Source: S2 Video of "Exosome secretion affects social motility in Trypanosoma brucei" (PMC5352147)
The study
The authors work with procyclic (insect-stage) T. brucei in culture. They silence genes by tetracycline-induced RNAi, study the vesicles that the cells release, and test how colonies spread and respond to neighbouring colonies on semi-solid agarose plates (social motility).

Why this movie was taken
SEC63-silenced cells are a comparison line in the plate assays. Earlier work found that silencing SEC63 shuts off spliced leader RNA transcription and triggers a death pathway, so the state of the cells in the colony had to be checked by live imaging. The movie shows one view of a SEC63-silenced colony on a plate, about 60 h after plating (probably the age at the first frame; not stated exactly). It is a single greyscale panel; no fluorescent marker is mentioned. Imaging was at room temperature. The printed clock runs from 00:00 to 13:45 h over 56 frames, so about 15 min per frame if evenly spaced. Scale bar 200 µm.

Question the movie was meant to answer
Do the cells in a SEC63-silenced colony show signs of being alive, such as movement, at this time after plating?

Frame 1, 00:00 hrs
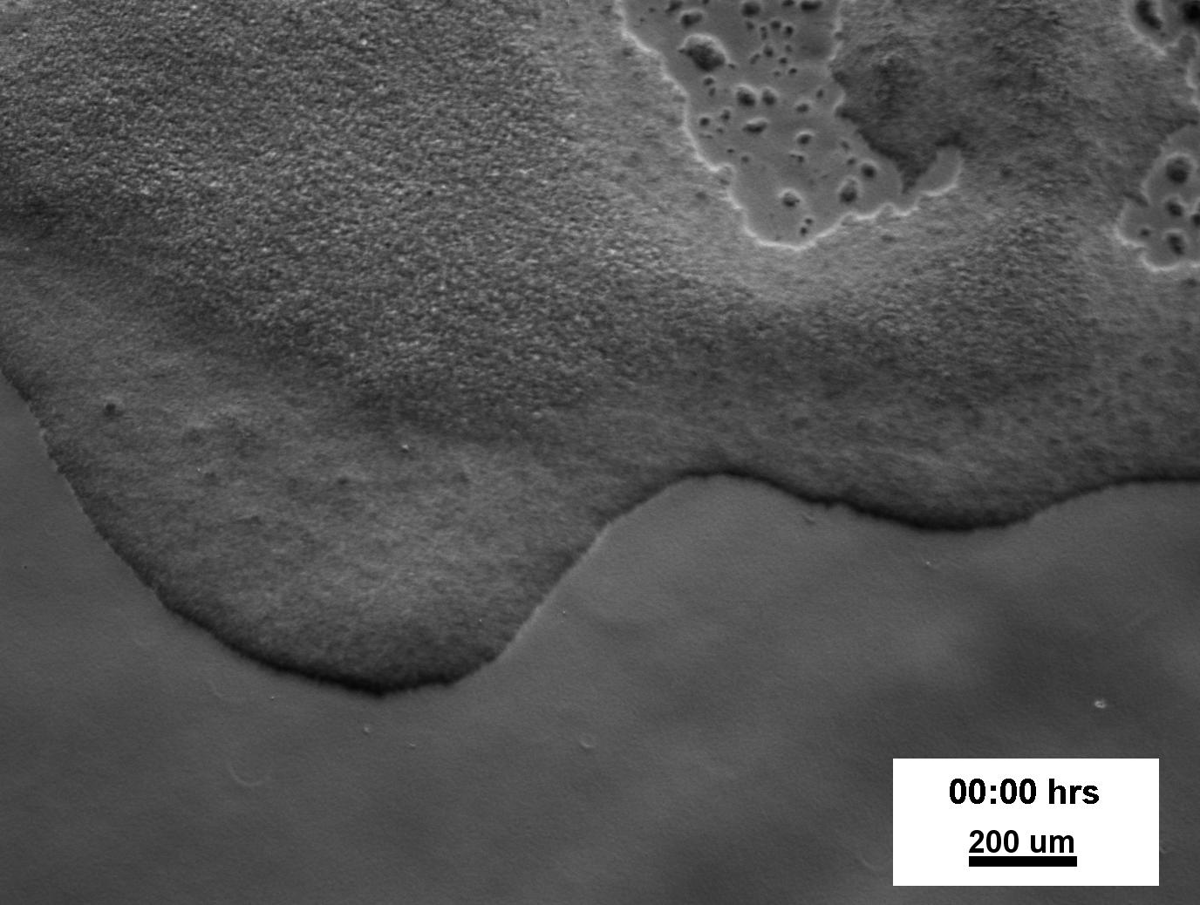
This is the edge of a colony of procyclic *T. brucei*, a dense community of flagellates lying in a thin fluid film on agarose. Each cell, roughly 20 µm long and barely resolved here, swims by beating a flagellum attached along its body. In normal colonies, cells gather at the rim and advance together as projections, which is social motility, and neighbouring colonies can alter their course.

SEC63 helps move new proteins into the ER. Its loss is known to shut off spliced leader RNA transcription; because every trypanosome mRNA needs that leader by trans-splicing, cells should gradually lose the ability to replace their proteins and head toward death. Existing flagella could still beat for a while, so the movie asks whether these cells remain active.

At about 60 h the colony is still a cohesive mass. Its margin bulges into one broad lobe, about 400 µm beyond the adjacent notch, and a shallower one, so the cells probably spread earlier. The population is coarse-textured inside and smoother near the rim. Farther in, sharply bounded clearings hold only scattered clumps; cell loss, cells moving away or retraction of the fluid film could each explain them. One frame cannot show whether the cells are moving.

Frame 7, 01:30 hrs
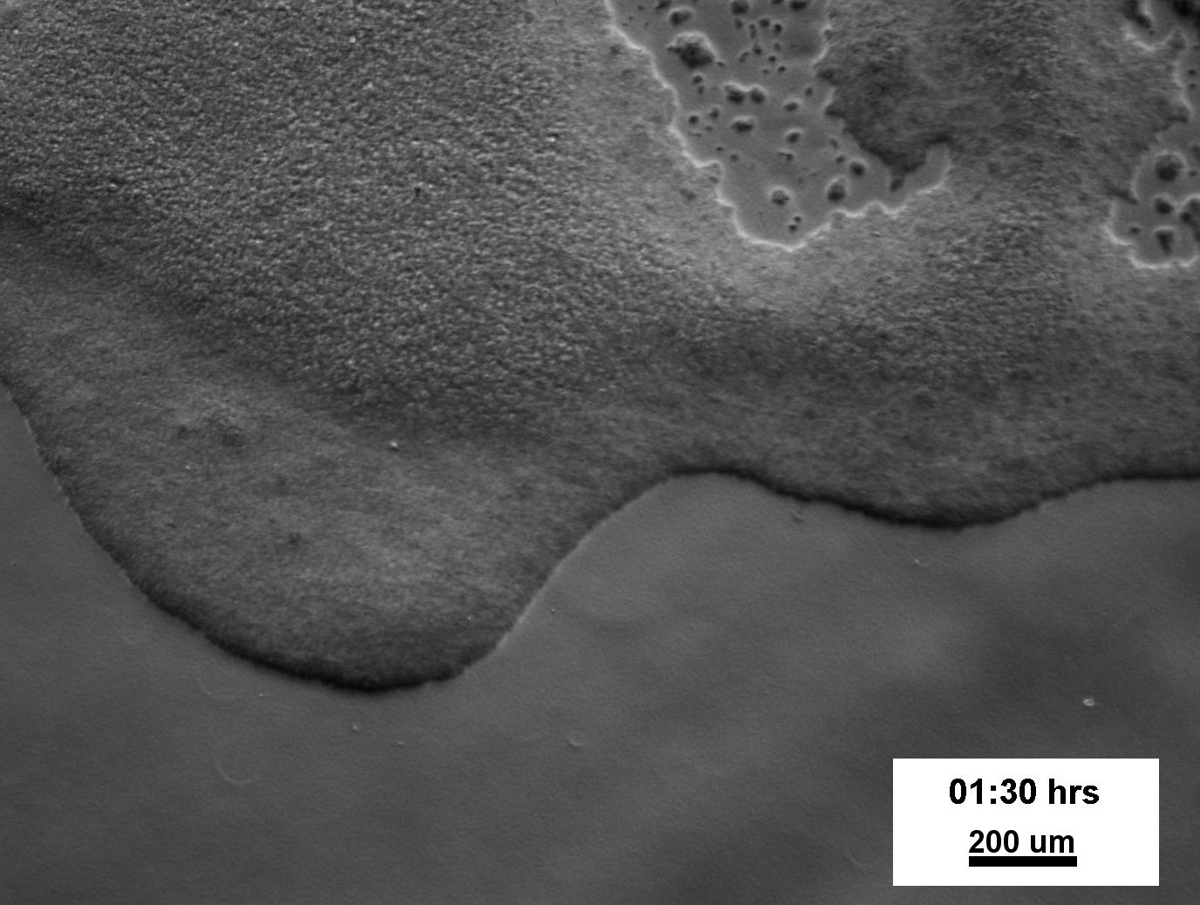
The cells are probably swimming throughout the colony, although the community is not advancing. Within 15 minutes the fine pattern of the population is almost wholly replaced, in the coarse interior as well as the smoother lobe, while clumps in the clearings and debris on the bare agarose keep their form. In advancing projections elsewhere, cells swim in all directions and one was tracked from tip to base and back in 15 minutes (PMC7987620), so such turnover fits flagellar motility; these frames cannot resolve swimming itself.

Small dark patches in the lobe, perhaps local heaps or gaps among the cells, last much longer than this grain. One stays put for 75 minutes and then vanishes, and another appears at about 45 minutes and persists. They may mark places where cells collect. A bright particle nearby keeps its place too, but it may be stuck to the agarose, so it says little about fluid flow.

Once whole-field drift is allowed for, the lobe, the notch and the shallower bulge have not moved in 90 minutes. The large clearing holds its outline; in a bare pocket of the smaller one, the cell mass has begun to close on an isolated clump.

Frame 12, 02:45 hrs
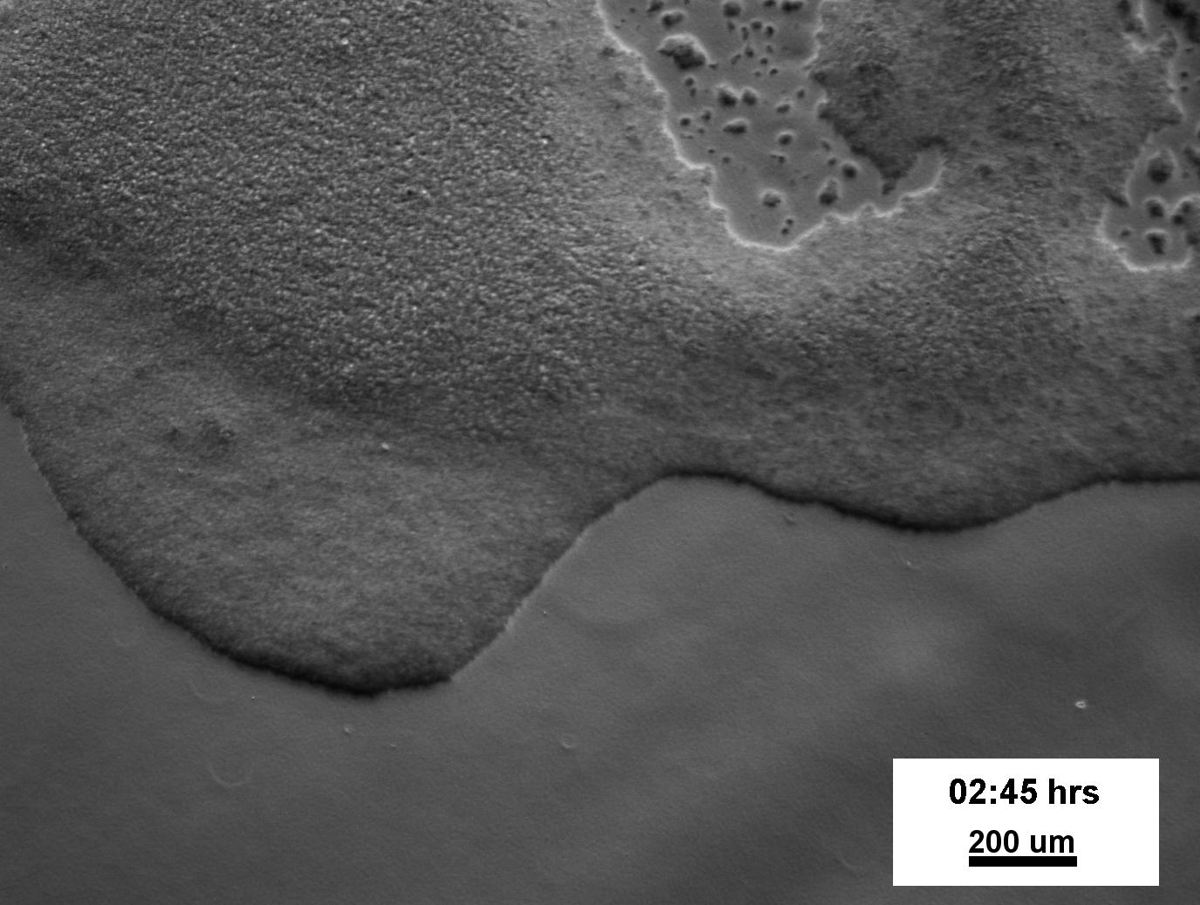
The cells keep rearranging inside a community that is not spreading. The fine pattern of lobe and interior is again replaced from frame to frame, while the main lobe, notch and shallow bulge stay in place against debris on the bare agarose.

Within the lobe, the dark patch nearer the rim disperses by 02:00. Another, in mid-lobe, weakens by 02:45 but does not quite go, and it has held the same site since the start. The larger patch farther back persists and becomes more granular, perhaps because cells there are clumping; a small dark neighbour stays beside it.

In the pocket of the smaller clearing, the isolated clump merges with the surrounding cell mass between about 02:15 and 02:45, so this inner boundary is not static. Two cell-filled films may have touched and run together, as communities on agarose are known to merge (PMC2813273). The large clearing and its clumps keep their outlines.

Reshuffling without advance fits flagella driving cells past one another in many directions. That would mean the motility machinery still has ATP and working proteins despite SEC63 loss, though changes in the fluid film could contribute.

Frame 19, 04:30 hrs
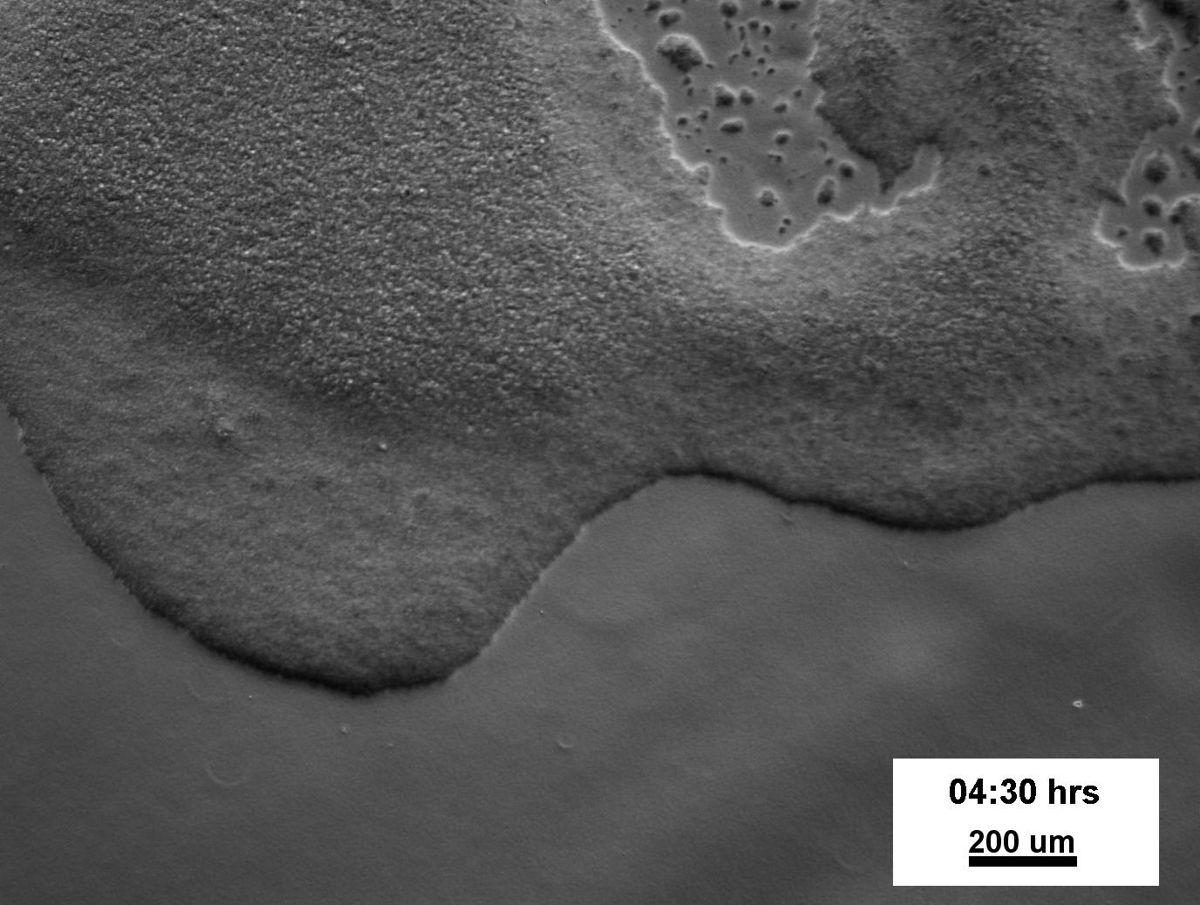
The cells in the lobe keep forming and losing small local gatherings while the outer rim stays where it is, so the population still looks active at 04:30. The mid-lobe spot that had weakened by 02:45 builds to a clear peak around 03:30 and is faint again by 04:00, all at the same site. From 04:15 a second spot forms about 95 µm away, just where the 75-minute patch of the first hour vanished. Cells therefore seem to return to particular places, perhaps an unevenness in the agarose or something sticky.

The granular patch farther back shrinks to a compact clump, and the small neighbour that had stayed beside it since the start is gone by 04:30. Cells may be leaving or packing down there rather than migrating as a group.

Flagellar swimming probably drives this turnover, because spots both gather and disperse within 15–30 minutes, which passive settling explains less easily. Local changes in fluid depth at a fixed irregularity could still contribute.

The rim shows no clear advance. The large clearing keeps its outline, so there is no visible breakdown either.

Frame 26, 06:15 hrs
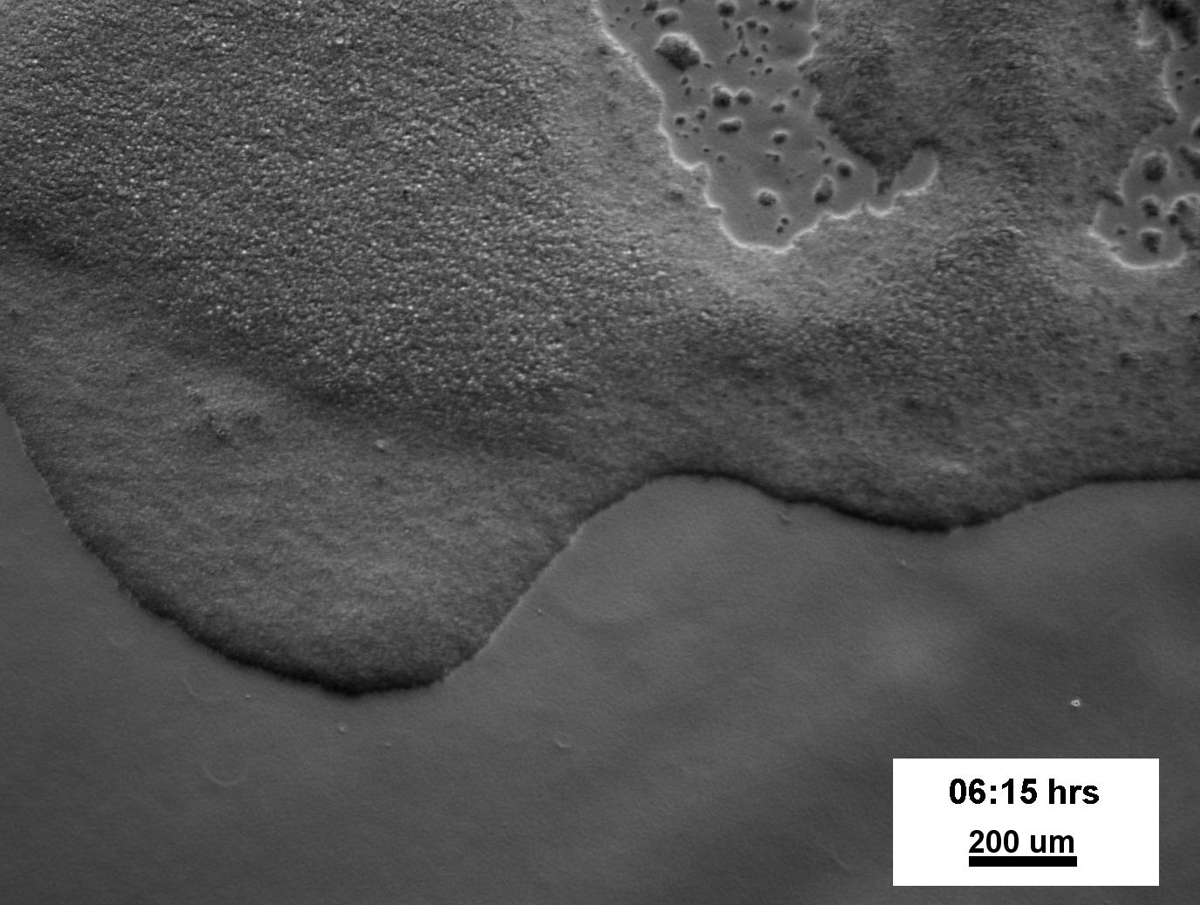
The cells keep gathering and dispersing locally without moving the colony's front, so the lobe still behaves like an active population at 06:15. The mid-lobe spot that had formed again by 04:30 sharpens at 04:45, is nearly gone by 05:00 and is lost by 05:30, again too brief to be explained easily by slow settling. Another faint spot comes and goes just rimward of the bright particle.

The granular clump farther back stays compact until about 05:45. By 06:00 a dark neighbour stands out beside it, on the side opposite the one lost by 04:30, and the clump looks broader at 06:15. Cells may be collecting around something fixed there, such as a sticky aggregate or an uneven patch of agarose, although a local change in fluid depth could look similar.

The rim shows no clear advance and the large clearing no breakdown, but the bare pocket in the smaller clearing has narrowed further. Motility and spreading can come apart: in normal projections, how fast single cells swim does not predict how fast the projection advances (PMC7987620). Active cells behind a stalled front are therefore plausible, and these frames cannot tell whether SEC63 loss is the cause of the stall.

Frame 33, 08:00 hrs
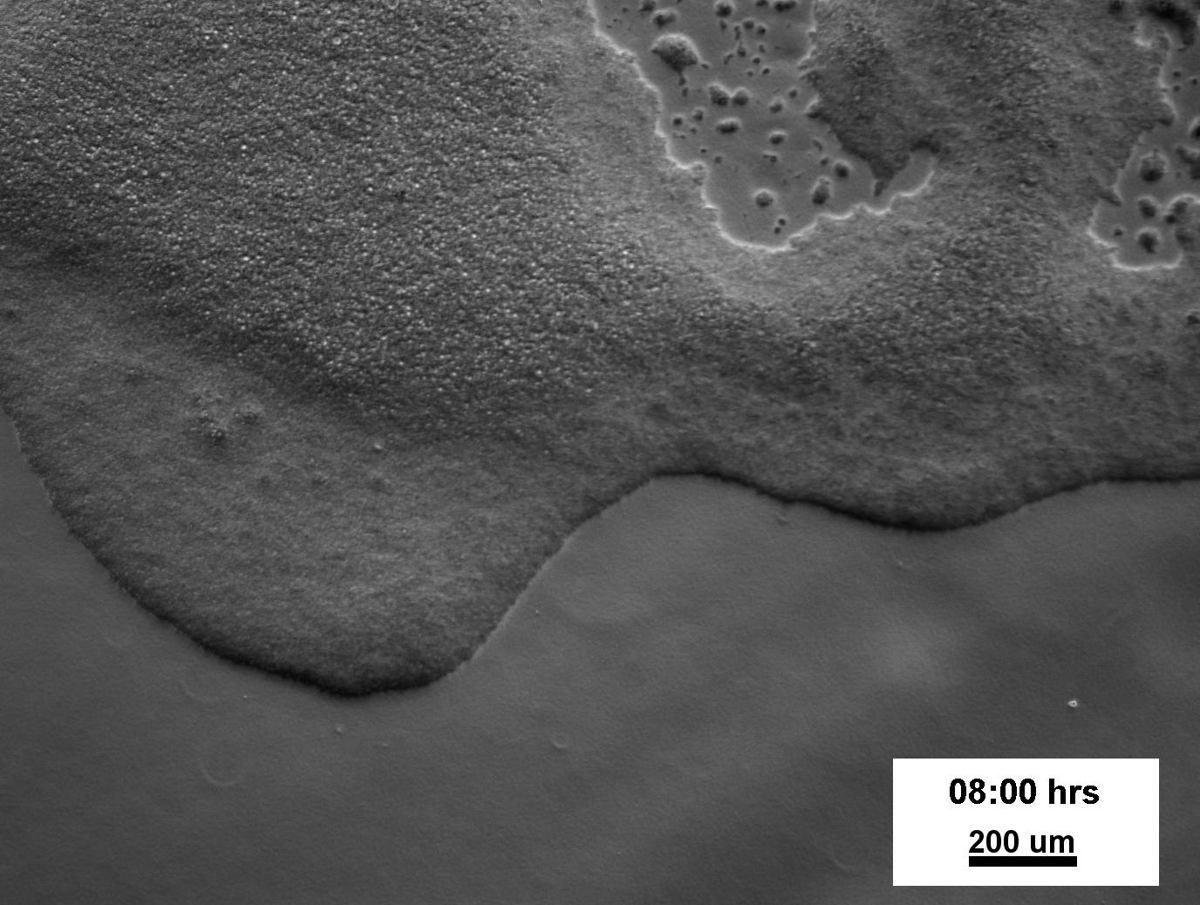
The cells in the lobe are still gathering locally without carrying the rim forward, and they return to sites used before. From 06:30 faint dark spots in mid-lobe vary in contrast, and by 07:45–08:00 they form a loose row of three, roughly 100 µm apart. Two of the three stand where gatherings peaked around 03:30 and 04:45, and the third where a faint spot had come and gone near the bright particle. The dark neighbour of the granular clump stays beside it throughout, so this gathering lasts for two hours rather than minutes.

Swimming cells probably accumulate and leave at these spots, perhaps where the agarose or fluid film is uneven, or where cells stick together. Recurrence in one place makes a fixed feature or fluid-depth effect hard to dismiss. The finer evidence does not share that weakness: the grain of both lobe and interior is still replaced every 15 minutes, which fits continued motility though it does not prove it.

The outer rim holds to within about 5 µm against debris on the agarose, and the pocket in the smaller clearing continues to narrow. After eight hours the community shows neither clear advance nor collapse.

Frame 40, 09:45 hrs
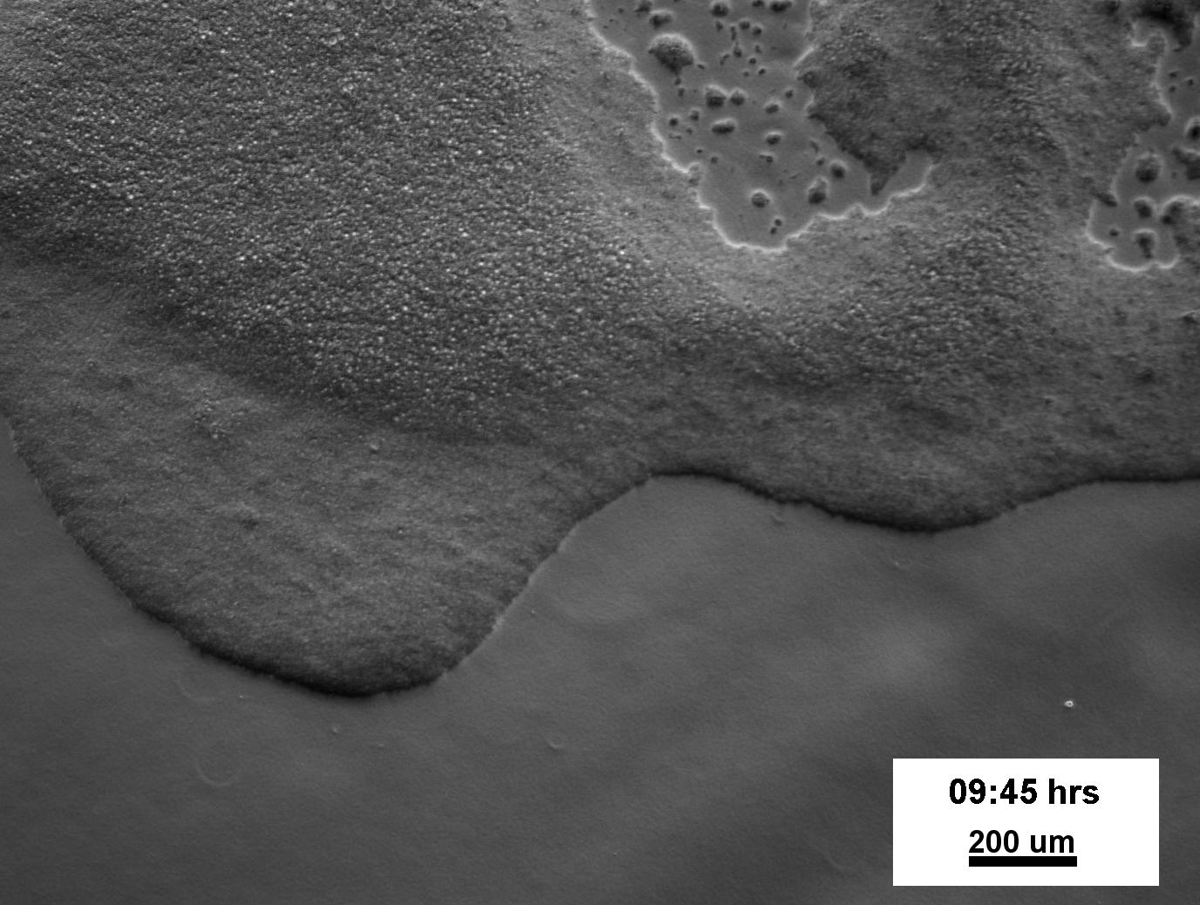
The cells in the lobe are still rearranging at 09:45, now on a broader scale. From about 09:00 the smooth population takes on faint oblique bands, clearest at 09:30–09:45. Trypanosomes are long and swim along their axis, so crowded neighbours may be lining up or streaming in loose groups; alignment of neighbouring cells is known near projection rims, where it is temporary (PMC7987620). Shallow ripples in the fluid film could look the same, and I cannot follow individual cells to decide.

The local gatherings keep turning over. The row of three mid-lobe spots weakens and is almost gone by 09:45, while a small spot stands out closer to the tip, where a fainter one had shown at 06:30–07:00. The granular clump loses its dark neighbour after 08:30 and much of its own contrast, but its pale grains stay put, which supports a fixed aggregate around which mobile cells come and go.

The flanks and notch have not moved, while one side of the lobe's tip has crept forward by about 10 µm since the start, half a cell length. The activity, probably flagellar, therefore produces almost no net advance.

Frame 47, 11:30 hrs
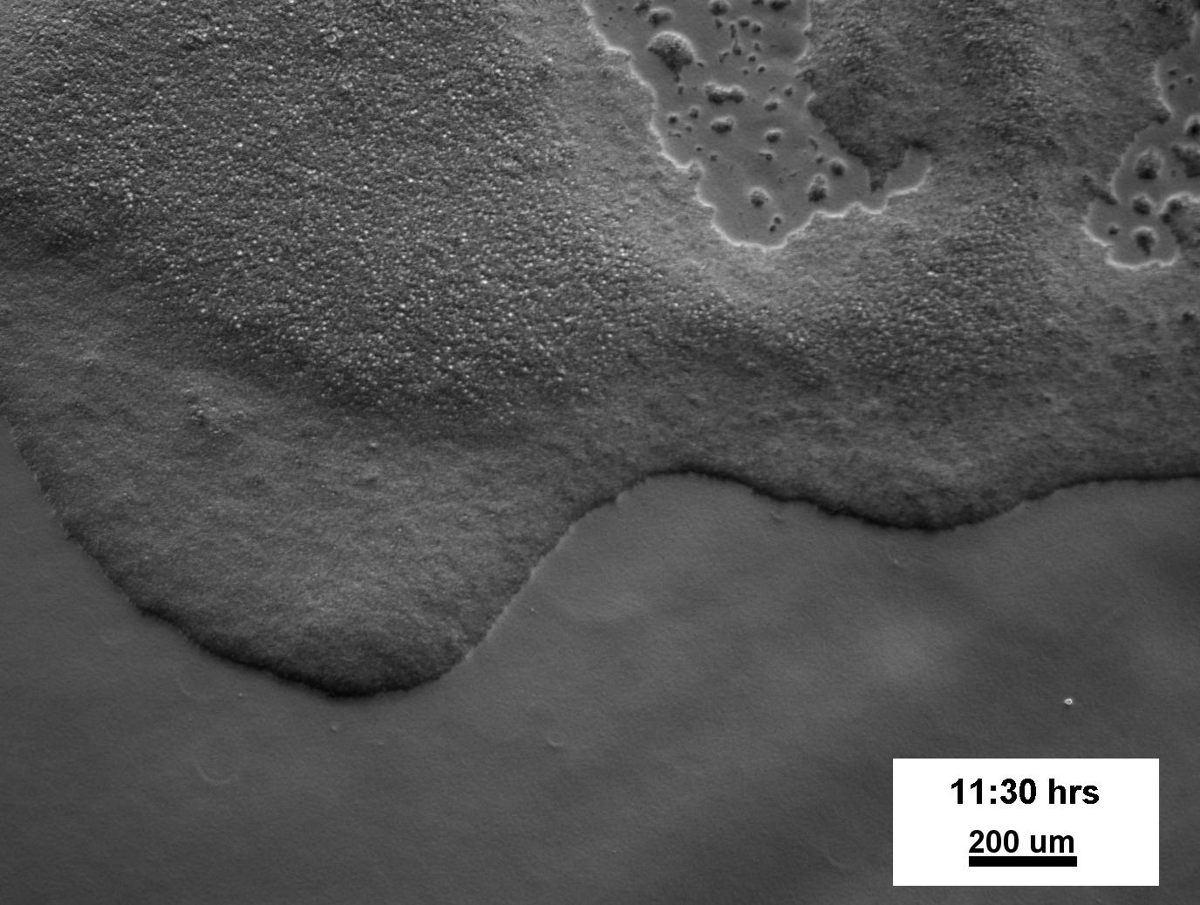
Cell masses deeper in the colony have run together, and the cells in the lobe are still rearranging at 11:30. In the smaller clearing, a steep-edged mass joins the main population between 09:45 and 10:00, and by 10:15 textured cells occupy all that was left of the bare pocket, which had been narrowing for hours. In the larger clearing, two neighbouring clumps become bridged in the same 15 minutes and stay joined. Swimming cells may press such edges together, but once two wet masses touch, surface tension could merge them quickly, so this step is weaker evidence of motility than the reshuffling elsewhere. Why both mergers fall in one interval is unclear.

In the lobe, the broad oblique bands of 09:45 do not last, and finer streaks come and go, so any alignment or streaming is temporary. The gathering just rimward of the bright particle persists with varying contrast. The spot nearer the tip returns at 10:45–11:00 and is gone again by 11:15, while the granular clump farther back regains dark contrast at the same site.

The outer rim remains almost in place, so this probable motility still produces no outward migration to speak of.

